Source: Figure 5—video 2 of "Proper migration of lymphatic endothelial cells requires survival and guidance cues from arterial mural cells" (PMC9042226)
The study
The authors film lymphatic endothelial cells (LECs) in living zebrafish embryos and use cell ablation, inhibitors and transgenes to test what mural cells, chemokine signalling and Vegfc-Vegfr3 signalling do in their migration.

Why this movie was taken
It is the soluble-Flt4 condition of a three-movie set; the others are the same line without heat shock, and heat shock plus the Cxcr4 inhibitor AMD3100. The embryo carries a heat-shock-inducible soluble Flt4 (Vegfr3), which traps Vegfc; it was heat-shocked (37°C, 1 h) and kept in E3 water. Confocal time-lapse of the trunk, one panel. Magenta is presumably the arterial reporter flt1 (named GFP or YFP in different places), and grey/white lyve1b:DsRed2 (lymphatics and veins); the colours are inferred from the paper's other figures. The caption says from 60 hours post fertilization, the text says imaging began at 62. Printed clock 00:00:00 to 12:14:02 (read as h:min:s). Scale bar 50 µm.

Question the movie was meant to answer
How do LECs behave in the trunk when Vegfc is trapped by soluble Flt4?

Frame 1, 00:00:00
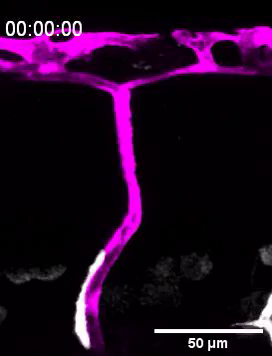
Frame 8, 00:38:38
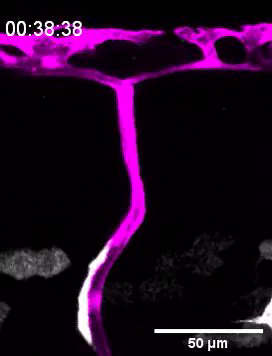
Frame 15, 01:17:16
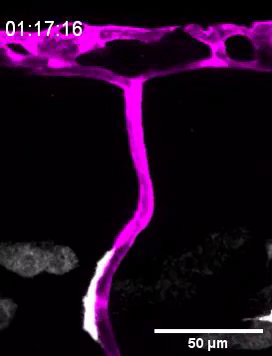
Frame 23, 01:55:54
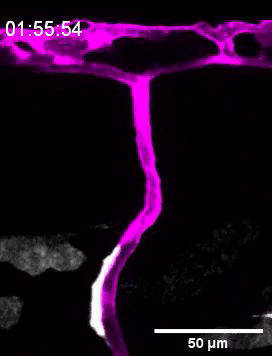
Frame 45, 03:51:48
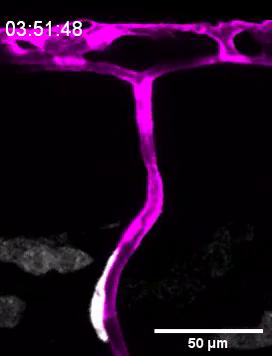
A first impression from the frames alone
Flt1-bright bands travel along the artery in both directions past a stalled LEC. Frames: a bright band starts beside the LEC and shifts ventrally over the first hours. From about 11:00 a strongly labelled streak and then a patch appears beside the LEC, and the patch shifts dorsally by 12:14. Known: endothelial cells can move within vessel walls, often in relation to flow, and one study cited in the notes saw such migration in venous but not arterial intersegmental vessels. Inference: arterial cells here may be exchanging positions in both directions. If so, the track carrying LECs is itself moving. Reporter level changes could mimic cell movement.

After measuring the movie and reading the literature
Bright artery patch creeps down, then splits
In one zebrafish trunk artery beside a stalled lymphatic cell, one bright band about the size of a cell body slides slowly toward the aorta and then gives way to two pieces that move apart, which could be an artery cell drifting and dividing or two neighbouring cells parting, and the movie cannot tell these apart.

What cannot be tested comes first. This movie has no label for nuclei, chromatin or cell junctions, and no record of blood flow. It can show that arterial signal moves, not that a cell migrates, divides or goes upstream.

Vegfc is trapped in this embryo, and the lymphatic cell beside the artery stalls, shrinks and rounds. The first reader noticed bright flt1 bands moving both ways in the arterial wall. In this one vessel the movement is real. The file has 20 time points 38.6 minutes apart. One band is nearly still until 02:35; then its peak shifts ventrally by 47 px (20 µm, 2.3 µm/h), its centre by about 16 µm. Landmarks of the same vessel do not follow it.

The late dorsal move is a different event. One broad body at 10:18 becomes streaks on opposite walls at 10:57, and two bodies 18 µm apart by 12:14; the brighter has moved dorsally at about 8 µm/h. Cell division is the single most likely reading, at about 40%, but several measurements speak against it. The band's signal first fell more than fourfold and later rose, so near-equal totals before and after the split mean little. A neighbouring bright signal was at the lower edge earlier, and the two walls were already separate at 09:39. Two neighbouring cells parting, as the first reader's two-way idea would allow, remains possible. The vessel also widens below the patch, so lumen change may contribute.

Other movies give mixed support. With AMD3100, two of three bodies move ventrally; without heat shock, none of two clearly does. In the DMSO nuclear movie, one nucleus drifts ventrally and one neighbour becomes two, but most bright nuclei in the other vessels stay still and one faint nucleus moves dorsally. With one embryo per condition, no effect of soluble Flt4 can be claimed.

The source paper prints stills of this embryo but plots only lymphatic cells; Figure 5 supplement 2 was not opened. The nearest published result is that cells of arterial segmental vessels stay or move slightly ventrally at 32-54 hpf, while another study found no migration in these arteries. Division in lumenised trunk vessels is well described. What is left as new is one later example, of low interest until a nuclear and a junction label are filmed with flow.

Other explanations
1. Two neighbouring cells meet and part, or one cell reverses (the first reader's two-way movement). For: bottom-edge signal at y=352-354 before the split and separate left- and right-wall peaks at 09:39. Against: the late separation is fast compared with the earlier drift. About 35% for the late phase.

2. Lumen opening or collapse, perhaps with the rounding LEC pressing on the vessel. For: width below the patch is 24 px at the end against 17-22 before, and the patch is 15-16 px; a dorsal segment dims and recovers at 03:52 and 09:39-11:35; brightness varies. Against: it does not predict steady drift for about 7 h. About 20% for the late phase, and compatible with mitosis.

3. Reporter level change in fixed cells. For: fourfold or more fall and later rise of the band excess. Against: the band translates through positions that were dim before. About 10% for the drift.

4. Stage drift or focus. Against: same-vessel landmarks do not follow. Under 5% after step 4; it can affect the first two hours.

5. Soluble-Flt4 effect. Cannot be tested with one embryo per condition; a nucleus also drifts in DMSO. About 10%.

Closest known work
PMC6737902 (opened, passages), nearest: cells of future arterial ISVs stay or move slightly ventrally (12 vessels, 67 cells, 32-54 hpf); 60% polarised ventrally. Same vessel type and direction; left as new is one flt1 band in one embryo after 60 hpf.
PMC6294260 (opened, passages): arterial-ISV cells polarise against flow but no evidence of migration in arterial ISVs. It argues against migration as the reading; my one band does not overturn it.
PMC4610218 (opened, passages): division in lumenised trunk vessels, with rounding, lumen constriction and daughter separation; same kind of event if mine is a division.
PMC8318303 (abstract only): nucleus migration and rearrangement in caudal vein pruning; different vessel.
PMC9042226 (source, opened): not reported in passages read.

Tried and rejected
Stage drift tested with three landmarks of the same vessel and rejected after step 4. Splices checked: none. The same kymograph on the no-heat-shock movie gives nearly still bodies and on the AMD3100 movie gives moving ones, so it can return both; landmark drift was not measured separately in those two movies, although the horizontal lymphatic line in the AMD3100 kymograph stays at y about 308-325. Conserved signal as proof of division: downgraded, since the measure varies threefold between nearby steps. In the nuclear movie, bright nuclei in other columns (y about 165, 165 and 135) stay put, one of them in a lyve1-positive vessel, and a faint nucleus in the studied column moves dorsally from about 110 to 90; these speak against general ventral drift. The automatic nuclear track was checked by eye only and has no readable scale. Vessel calibre under soluble Flt4 was not pursued: one embryo each, fixed threshold.

